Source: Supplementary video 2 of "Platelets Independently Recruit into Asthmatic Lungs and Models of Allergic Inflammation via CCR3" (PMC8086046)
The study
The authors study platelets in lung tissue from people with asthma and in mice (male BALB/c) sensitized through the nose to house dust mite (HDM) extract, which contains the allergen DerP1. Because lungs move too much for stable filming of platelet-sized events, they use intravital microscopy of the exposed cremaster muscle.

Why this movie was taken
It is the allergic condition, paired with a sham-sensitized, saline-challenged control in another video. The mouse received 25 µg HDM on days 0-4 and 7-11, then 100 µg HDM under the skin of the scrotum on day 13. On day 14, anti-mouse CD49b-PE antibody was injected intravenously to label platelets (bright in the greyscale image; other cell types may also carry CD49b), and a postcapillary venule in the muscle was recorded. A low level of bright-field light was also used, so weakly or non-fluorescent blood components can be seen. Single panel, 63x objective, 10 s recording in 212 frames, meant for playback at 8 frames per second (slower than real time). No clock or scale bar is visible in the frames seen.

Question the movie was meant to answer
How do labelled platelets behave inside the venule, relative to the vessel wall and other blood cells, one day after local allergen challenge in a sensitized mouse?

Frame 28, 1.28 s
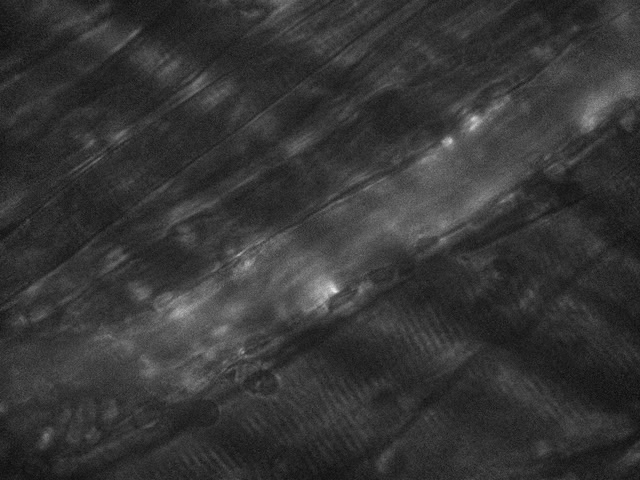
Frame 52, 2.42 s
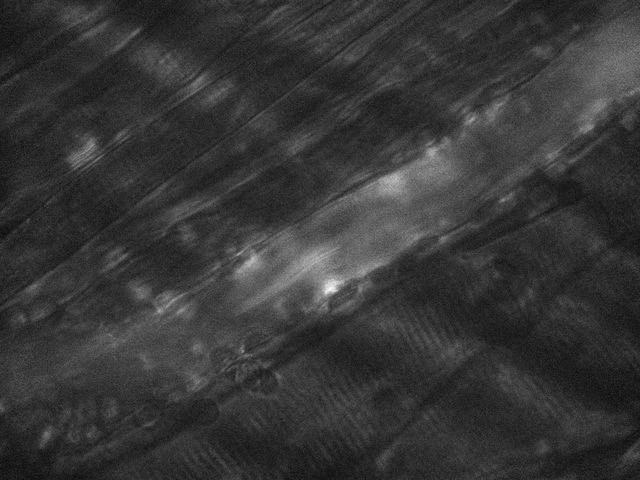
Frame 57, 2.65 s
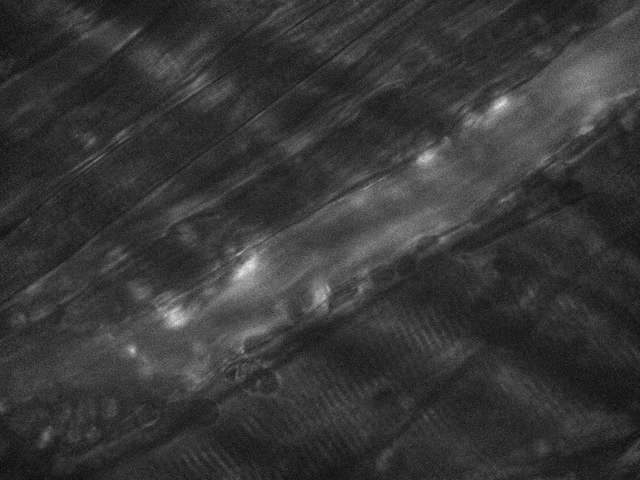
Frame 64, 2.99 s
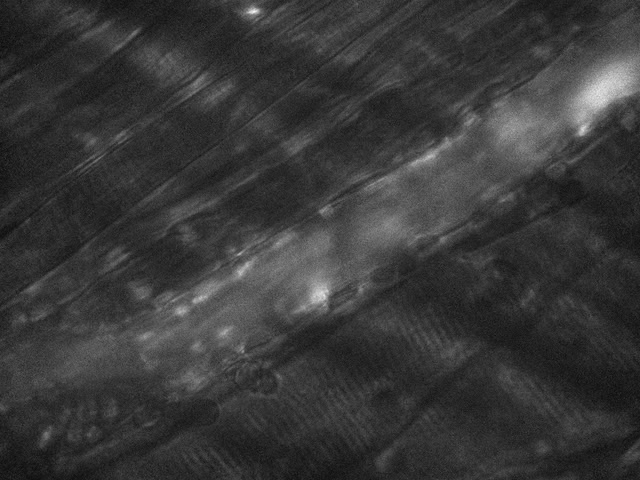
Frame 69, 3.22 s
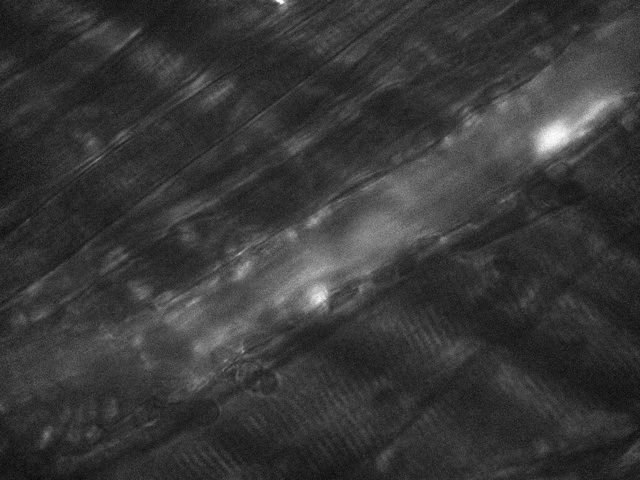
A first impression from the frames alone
One short wall segment captures CD49b-positive material in at least three separate episodes. Seen: compact spots sit at closely the same position at about 1.1-2.4 s, again at about 5.4-5.7 s, and as one intense spot from about 6.0 to 7.2 s. Weaker signal returns there at about 7.9-8.0 s. The notes treated these as unrelated pauses and rejected a third stable site, because each load is eventually released. Taken together, the material turns over while the site persists. The segment coincides with a textured bump in the wall that is visible throughout. Established: inflamed venular endothelium presents P-selectin and other ligands in patches, with leukocyte adhesion often clustered at hotspots. Inference: a local endothelial patch, or an endothelial or perivascular cell body bulging the wall, repeatedly captures platelets for about 1 s at a time. Disturbed near-wall flow over the bump could do the same without any special adhesiveness.

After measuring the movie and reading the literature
Two brief platelet stops, hotspot not shown
In one inflamed mouse vein, platelet-sized bright objects clearly stopped for about a second at nearly the same wall point twice, not three times, and because several other points were as busy the film cannot show that this point is special.

The test that would decide this claim is weak: whether stops cluster at one wall point cannot be judged well from two or three events (power 8% at three). Nothing that could hold a platelet was stained, so cause is untested.

What is seen: platelet-sized bright objects travel along the wall of one allergic venule, stop, and move on. Of four claimed loadings at one upper-wall point, two are clear stops. In the first, a spot arrives with a streak and sits for about 1.3 s, its position spread only 0.4 px. In the second, a brighter object stays at frames 128-156, slides off, and stops again downstream. Both stay bright after correcting for lumen brightness (32 and 73 grey levels, against 5 before). Nearby muscle moves up to 2.5 px, with medians of 0.4 px or less during both stops. The places agree within about 5 px.

The loading at frames 111-119 is mostly traffic: streaks arrive, skirt the irregular wall and leave, although some persistent signal remains. The signal at 7.9-8.0 s is not a stop (excess -2). A faint residue after the first stop (10-14) means that clean emptying between loads is not shown.

Is the point special? Merged pauses number 37 on the upper wall. The fullest 12-px window holds 3, as random placement gives (p=0.96). Dwell time is less one-sided. Tested alone, the named point is above random at two of three thresholds (p=0.016 and 0.005; 0.051 at the third). But it was picked after viewing; for the busiest point anywhere on that wall p is 0.36, 0.15 and 0.85, and two other points are busier at the main threshold. Pauses are absent from one long stretch, perhaps through focus. So a strong hotspot is unsupported and a weak one is not excluded.

The sham venule shows 5 components, 1.0 per 100 px against 6.2 here, but is noisier; it cannot test this point.

I favour ordinary stop-and-go rolling at about 65%, with an adhesive patch or a flow-altering bump at about 15% each. The paper's supplement counts slowing, stopping or leaving within 10 s as rolling; Figs 5G and 6D plot those counts without positions. The nearest work, PMC4859536, already describes platelet hot spots at junctions in cremaster venules, leaving little new. I would not follow this up from this movie.

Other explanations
(1) Local adhesive patch: about 15%. For: two dwells within about 5 px; dwell time high when this site is tested alone. Against: not significant after correction for choice of site; no marker imaged.

(2) Bump or adherent cell altering near-wall flow: about 15%. For: streaks curve around an obstacle at frames 82, 115 and 119; PMC6828708 shows bumps collect platelets. Against: texture-dwell correlation not significant; whether the bump is luminal is unresolved. Flow was not measured.

(3) Constant refraction or lensing of passing fluorescence: about 5% as the whole cause; likely contributes to the baseline. For: ripple always present; ROI-lumen correlation 0.33. Against: excess persists after lumen correction (32 and 73), and the episode-3 object leaves.

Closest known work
Nearest: PMC4859536 (opened in passages). Mouse cremaster venules; platelets adhere at junctional 'hot spots', needing VWF and GPIIbIIIa. Same tissue and idea; differs in stimulus, firm adhesion (30 s or more) and marked junctions; it says the role of transient rolling platelets cannot be stated. Left as new: only possible repeated 1-s stops at one spot in an allergic venule, which is not demonstrated here.
PMC6828708 (opened in passages): platelets aggregate downstream of adherent neutrophils; bumps raise deposition. Differs: thrombosis, over minutes.
PMC3176312 (opened in passages): same CD49b label; brief wall interactions in untreated liver. Differs: organ.
PMC8086046 (source, opened in passages): counts such pauses as rolling, no positions.

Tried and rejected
Local motion, duplicates and saturation as causes. Pure lumen-brightness effect. Event-count clustering at three thresholds and two window sizes, neither wall significant for its fullest window; null restricted to the busy stretches (scan p=0.999, pairs p=0.86). Dwell-time permutation: site-alone significant at two thresholds, neither wall significant for its busiest point (upper 0.85/0.36/0.15, lower 0.99/0.99/0.19). Merged counts depend on threshold: at 20, episodes 2 and 3 fuse into one event. Sarcomere scale: FFT gave 8.6 px in one patch and 14.2-14.3 px in two, so no micrometre values are claimed. Texture correlation not significant.

